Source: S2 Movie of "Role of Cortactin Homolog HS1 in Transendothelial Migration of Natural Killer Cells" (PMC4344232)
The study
The authors deplete the actin regulator HS1, or its binding partner Vav1, from human NK-92 natural killer cells, place the cells on cultured monolayers of human dermal microvascular endothelial cells, and test how they move over the monolayer and whether they cross it.

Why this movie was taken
It is an example of the live imaging used to watch NK cells on the endothelium. It is a cropped view from a movie similar to S1 Movie, so the conditions are taken from there: endothelium on a fibronectin-coated glass-bottom dish, treated overnight with TNFα and briefly with the chemoattractant SDF-1α; NK cells added about 1 h before imaging. The caption does not say whether these NK cells are control or HS1-depleted. Single panel, transmitted light (DIC), no fluorescent marker; 40X objective, three focal planes 1 µm apart covering the endothelial surface and the NK cells, probably shown as a maximum projection. One frame per min; printed clock 0 to 30 min. No scale bar visible.

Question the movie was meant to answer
How do the NK cells and the endothelial monolayer behave over time, and where are the NK cells relative to the monolayer?

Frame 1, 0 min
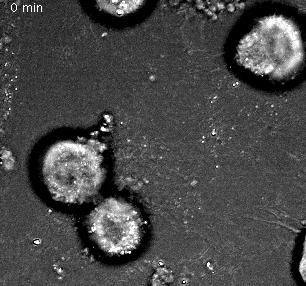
NK cells leave the blood by gripping inflamed endothelium, crawling over it and squeezing through or between its cells. Here TNFα has primed the dermal endothelium, which in other work raises adhesion molecules such as ICAM-1 and VCAM-1, while SDF-1α should signal through CXCR4 on the NK cells to activate integrins and polarise actin. HS1, working with Vav1, is thought to support the branched actin behind adhesion and protrusion; the movie tests whether these cells crawl, stall or cross, though their HS1 status is not given.

At the start, the NK cells appear to sit on top of the monolayer. Each is thick and refractile, with a broad dark halo, whereas a cell flattened beneath endothelium would normally lose that halo. The two neighbouring cells are nearly round with rough, probably microvillus- or ruffle-covered surfaces, and the larger bears a knobbly cluster on the side away from its smoother margin, perhaps blebs, a trailing tail or attached debris. The cell at the upper right is less symmetrical, with a granular lobe beside a smoother body, so it may be polarised. The endothelium is a thin, continuous sheet with scattered granules, probably organelles, and fine fibres; its junctions are not clear and no gap is evident. Projected focal planes make depth provisional.

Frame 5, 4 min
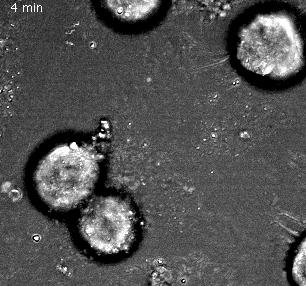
The NK cells are adhering and remodelling their shape on top of the endothelium, with only slow, short-range movement. The touching pair shifts together by about an eighth of a cell diameter in 4 min. Endothelial granules just behind it slide the same way by about half as much, while those farther off barely move, so this is probably slow crawling that also tugs on the endothelium, though one cell could be pulling the other. The knobbly cluster keeps pace with the larger cell, which favours a tail or attached material over debris on the endothelium. A small round knob appears on that cell's margin at about 2 min and persists, perhaps a pressure-driven bleb or a captured particle.

The upper-right cell stays in place and keeps its granular lobe beside a smoother body. Its outline rounds briefly at 3 min, but the notch between the two parts is still there at 4 min, so its polarity probably persists, maintained by cortical actomyosin. Fine lines next to the granular lobe, faint at first, sharpen by 4 min, perhaps tethers or tension in the endothelium. No gap opens. Every NK cell keeps its dark halo, so none shows evidence of crossing.

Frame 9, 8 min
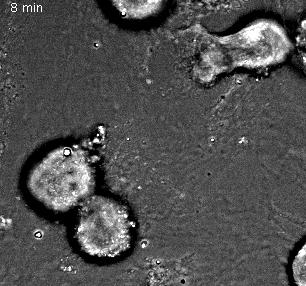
The upper-right NK cell breaks symmetry and has probably begun to cross the endothelium. A small ruffled patch emerges at about 7 min beyond its halo, near where the fine lines met its edge. Within the next minute the cell extends a broad, thin front from that side. The front has largely lost the dark halo, while the narrowed body behind remains thick and refractile, joined to it by a tapering waist. That fits a leading part flattened beneath the endothelium with the rear still on top. A lamellipodium spread over the surface could look similar, and no pore or junction is resolved.

Branched actin, which HS1 and Vav1 are thought to support, probably drives the front, with myosin contraction squeezing the body forward. A faint line appearing in the nearby endothelium may be a strained fibre or junction.

The touching pair keeps its halos and moves little; the larger cell becomes more angular, so it is reshaping without evident crossing.

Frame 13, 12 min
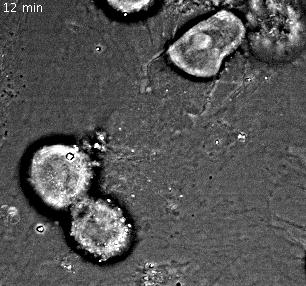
The upper-right NK cell makes a fast, amoeboid shift. Its centre moves about two-thirds of a cell diameter from 8 to 12 min, most of it in the first minutes. By 9 min its bulk has flowed into the former thin front, which becomes thick and two-pronged, while the rear shrinks to a knob beyond a tight waist. That fits squeezing through a constriction, probably by actomyosin contraction. But the dark halo returns around the front, and by 11 min the waist has opened again, so my earlier reading of crossing is weaker; crawling on the surface fits as well.

By 12 min the prongs are gone and the cell is compact, with a clear rim, a visible round inner body and a halo thinner than the pair's. It may be flatter or partly covered, but full crossing is not shown. Fine lines now run from both flanks of its leading side, and one meets a faint endothelial feature already present at 8 min, so the cell may be pulling on endothelium, though retraction fibres are possible. A granular neighbour follows behind, touching its rear from 9 min.

The pair stays put, and the larger cell rounds up again.

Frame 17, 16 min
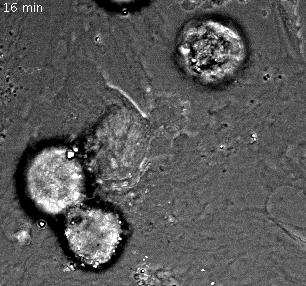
The upper-right NK cell has most likely gone beneath the endothelium, which revives the crossing reading I had weakened. At 13 min it narrows to a wedge, while a faint, striated, halo-free patch appears beside the touching pair, more than a cell diameter ahead. By 14 min the refractile body is gone, and one broad territory edged by fine lines joins its former site to the patch. The rear probably drained by actomyosin contraction, through a narrow opening, into a front already underneath. T cells under endothelium likewise lose their dark DIC rim and cover a larger area (PMC5810271). From 13 min the pair's knobbly cluster blurs while debris elsewhere stays sharp, as if raised from below; a flat cell sliding under it on the surface could do the same. No pore is resolved.

By 15 to 16 min the territory condenses into a striated oval beside the larger paired cell, suggesting that the flattened cell pulls in its rear and keeps moving. The endothelium shows no lasting gap, so any opening probably reseals.

The granular neighbour, round and still haloed, shifts into the vacated site. It touches the mobile cell's last trailing knob until 15 min, so it may have been towed. The pair remains on top, barely moving.

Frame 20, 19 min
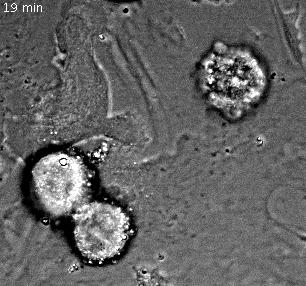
The halo-free NK cell is probably now crawling and spreading beneath the endothelium, away from the touching pair. Its striated oval fades from 17 min, and by 18 min a broad, thin granular territory extends to a lobed front more than a cell length away. At 19 min this territory has an irregular side margin. Such rapid flattening fits actin-driven protrusion in a confined space, so the condensation at 16 min was temporary. A curved line lengthens along one flank, then breaks into separate segments by 19 min. It could be the NK cell's edge or an endothelial margin it lifts and strains. Endothelial retraction or respreading could also produce these thin sheets, and no pore is resolved.

The knobbly cluster of the larger paired cell stays blurred until 18 min and is sharp again at 19 min, lying under a thin arc, as the territory moves off. The passing cell therefore probably lifted the cluster and then released it.

The granular neighbour moves about half a diameter, mostly by 17 min, and carries two persistent rounded bulges, probably blebs. It stays thick and haloed, as does the nearly stationary pair, so none shows crossing. Another haloed NK cell, beyond the lobed front, has almost left the view.

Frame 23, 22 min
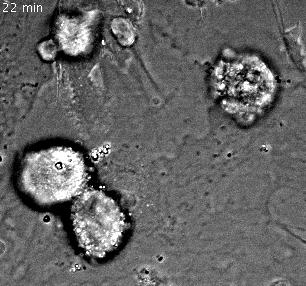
The halo-free NK cell probably abandons its flattened state and climbs back through the endothelium, although contracting on top of it remains possible. At 20 min its thin, granular territory is still broad, with a lobed margin near the larger paired cell, but a small bright spot appears inside its far part. By 21 min a refractile mass swells at that spot, flanked by two small lobes, and by 22 min this is a thick, haloed body while most of the sheet has drained away, leaving fine lines that resemble retraction fibres. Growth from a point while the sheet empties fits a cell flowing up through a narrow opening, driven by actomyosin contraction. The lobes first appear well inside the view, separate from the main body, so they might be emerging through different openings, but blebs or parts of another cell are not excluded. No pore is resolved.

A curved margin beside the larger paired cell forms at 21 min and is gone by 22 min, probably as the sheet withdraws. That NK cell broadens and its partner elongates, but both stay haloed, as does the blebbed granular neighbour, which shifts only slightly.

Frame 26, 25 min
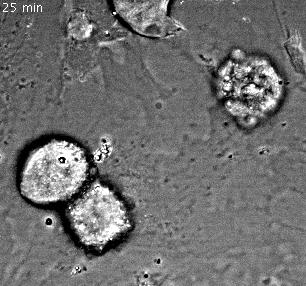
The mobile NK cell is probably draining its rear through a narrow passage into a new front near the edge of the view, so the rounding at 22 min was a pause rather than a retreat. By 23 min one lobe is gone from beside its compact haloed body, and the opposite lobe swells next to a broader mass. Over the next two minutes that mass enlarges as the body and lobe shrink, leaving a small, halo-free remnant by 25 min. This reciprocal change suggests one cell, with the lobes as emerging parts, moved by rear actomyosin contraction. An endothelial strip over its middle would explain the separate bodies, but no pore is resolved, and a second cell entering remains possible. No gap opens where it left.

The pair's contact narrows into a dark cleft; the larger cell smooths and the smaller turns angular, both still haloed. The granular neighbour barely moves. Its bulges outlast typical blebs, which usually retract within a minute or two, so it may be stressed.

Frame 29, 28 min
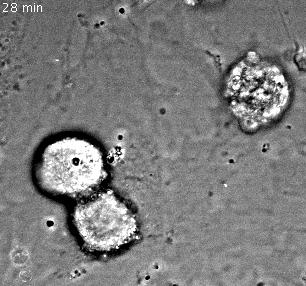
The mobile NK cell flattens and leaves the view while finishing the transfer of its rear. At 26 min its front has withdrawn toward the edge of the view, and its dark halo has thinned to a narrow line with a thin fringe. The small remnant behind spreads into a granular strip, fades by 27 min and is gone by 28 min, as expected if the tail drained or retracted. The endothelium there again shows no lasting gap, but whether the cell travelled above or beneath it stays unresolved. A haloed body at the edge at 28 min could be this cell thickening again or another.

The larger paired cell edges past its partner by a fraction of its diameter, denting, elongating, then rounding again. Its knobbly cluster and dark surface spot travel with it, so both are probably attached. Granular protrusions bridge the cleft by 26 min, so the partners probably re-engage. Both stay haloed, on top.

The blebbed granular neighbour shows little movement beyond the field's drift.

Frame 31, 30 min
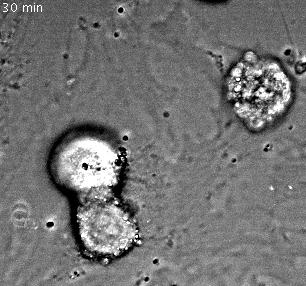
The touching NK cells stay on top of the endothelium and pull into a new arrangement. The larger cell dents beside its partner at 29 min. By 30 min its body has shifted sideways by about a quarter of its diameter, while the smaller cell and nearby endothelial granules move much less. A lower, granular bridge now fills the cleft, most likely an actin-rich protrusion or stretched adhesion holding the pair together. The larger cell's far margin blurs inside a broader halo, so it may be tilting or lifting there rather than flattening to cross. Its body closes on the knobbly cluster, which hardly moves; the cluster may therefore be a flexible tail or tether gripping the endothelium, not simply cargo as I suggested.

The haloed body now lies just beyond the view, but its dark halo still shows along the edge and widens slightly, so it is probably thick and on top; its identity is unresolved. The granular neighbour keeps its bulges and barely moves, fitting poor motility or stress. Over 30 min, only the mobile cell gave plausible signs of crossing, and none is proven.

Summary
NK cells leave blood by gripping inflamed endothelium through integrins, crawling with branched actin, and squeezing through or between endothelial cells with actomyosin contraction. Here TNFα and SDF-1α prime those steps, and the NK cells responded unequally.

One cell was highly motile. It was thick and haloed at 0 min, extended a thin front from a tapering waist by 8 min, and had moved about one cell diameter by 12 min. At 13 min a faint striated patch appeared well ahead of it; its refractile body vanished at 14 min, leaving a broad, halo-free territory that was still spreading at 19 min. A bright spot at 20 min grew into a thick, haloed body by 22 min as the sheet drained. Material then passed into a mass at the edge of the view, leaving a remnant at 25 min that was gone by 28 min. I treat these as one cell, though its identity is least certain at 21–25 min, because another haloed cell had left at that same edge by 20 min.

The touching pair stayed thick and haloed, reshaping and rearranging mainly after 26 min. A granular, blebbed cell, perhaps towed at first, crept less than half a diameter after 17 min. The endothelium showed no lasting gap.

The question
The movie answers this partly. It clearly shows differing NK behaviour: one cell elongates and relocates (8–12 min), while the pair remains nearly in place, probably above the monolayer, because its dark halos persist at 0, 8, 19, 25 and 30 min. The endothelium stays continuous as far as its faint contrast allows, with shifting lines and granules but no persistent hole where cells moved away.

The mobile cell most likely went beneath the endothelium at 13–20 min. It lost its dark rim and widened, as T cells do under endothelium in DIC (PMC5810271), and the knobbly cluster beside the pair went out of focus at 13–18 min, as if lifted, and recovered at 19 min. This is not proof: a very flat cell sliding on top could look similar, and projection discards depth. HS1's role cannot be judged, as the cells' treatment is unknown.

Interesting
1. The mobile cell apparently alternates between thick and flat states within minutes (14, 19, 22 min), so it might dip under the endothelium and come back rather than cross once. In the study's companion movie (S1), bright, haloed bodies also appear within a faint flat territory at 2–8 min, though a second cell arrives there. Confidence is moderate for going under, low to moderate for returning. Labelling NK membrane and endothelial VE-cadherin in different colours and imaging fast z-stacks would show each passage, and whether it is at a junction.

2. The pair stays in contact for 30 min, and a granular bridge fills its cleft by 30 min. NK–NK adhesion might restrain migration. The contact is certain; the restraint is a guess, and in S1 a single round, haloed cell also stays put for an hour, so roundness alone may go with immobility. Comparing the speed of paired and single cells, then blocking LFA-1 or CD2 while imaging F-actin, would test it, with controls for lost adhesion to endothelium.

3. The granular cell's rounded bulges persist from 17 to 30 min, longer than typical motility blebs, and several similar granular cells in S1 stay in place for 60 min. It may be stressed or dying, so counting it as a non-crosser would bias results. Confidence is moderate. Annexin V and a viability dye during imaging would tell.

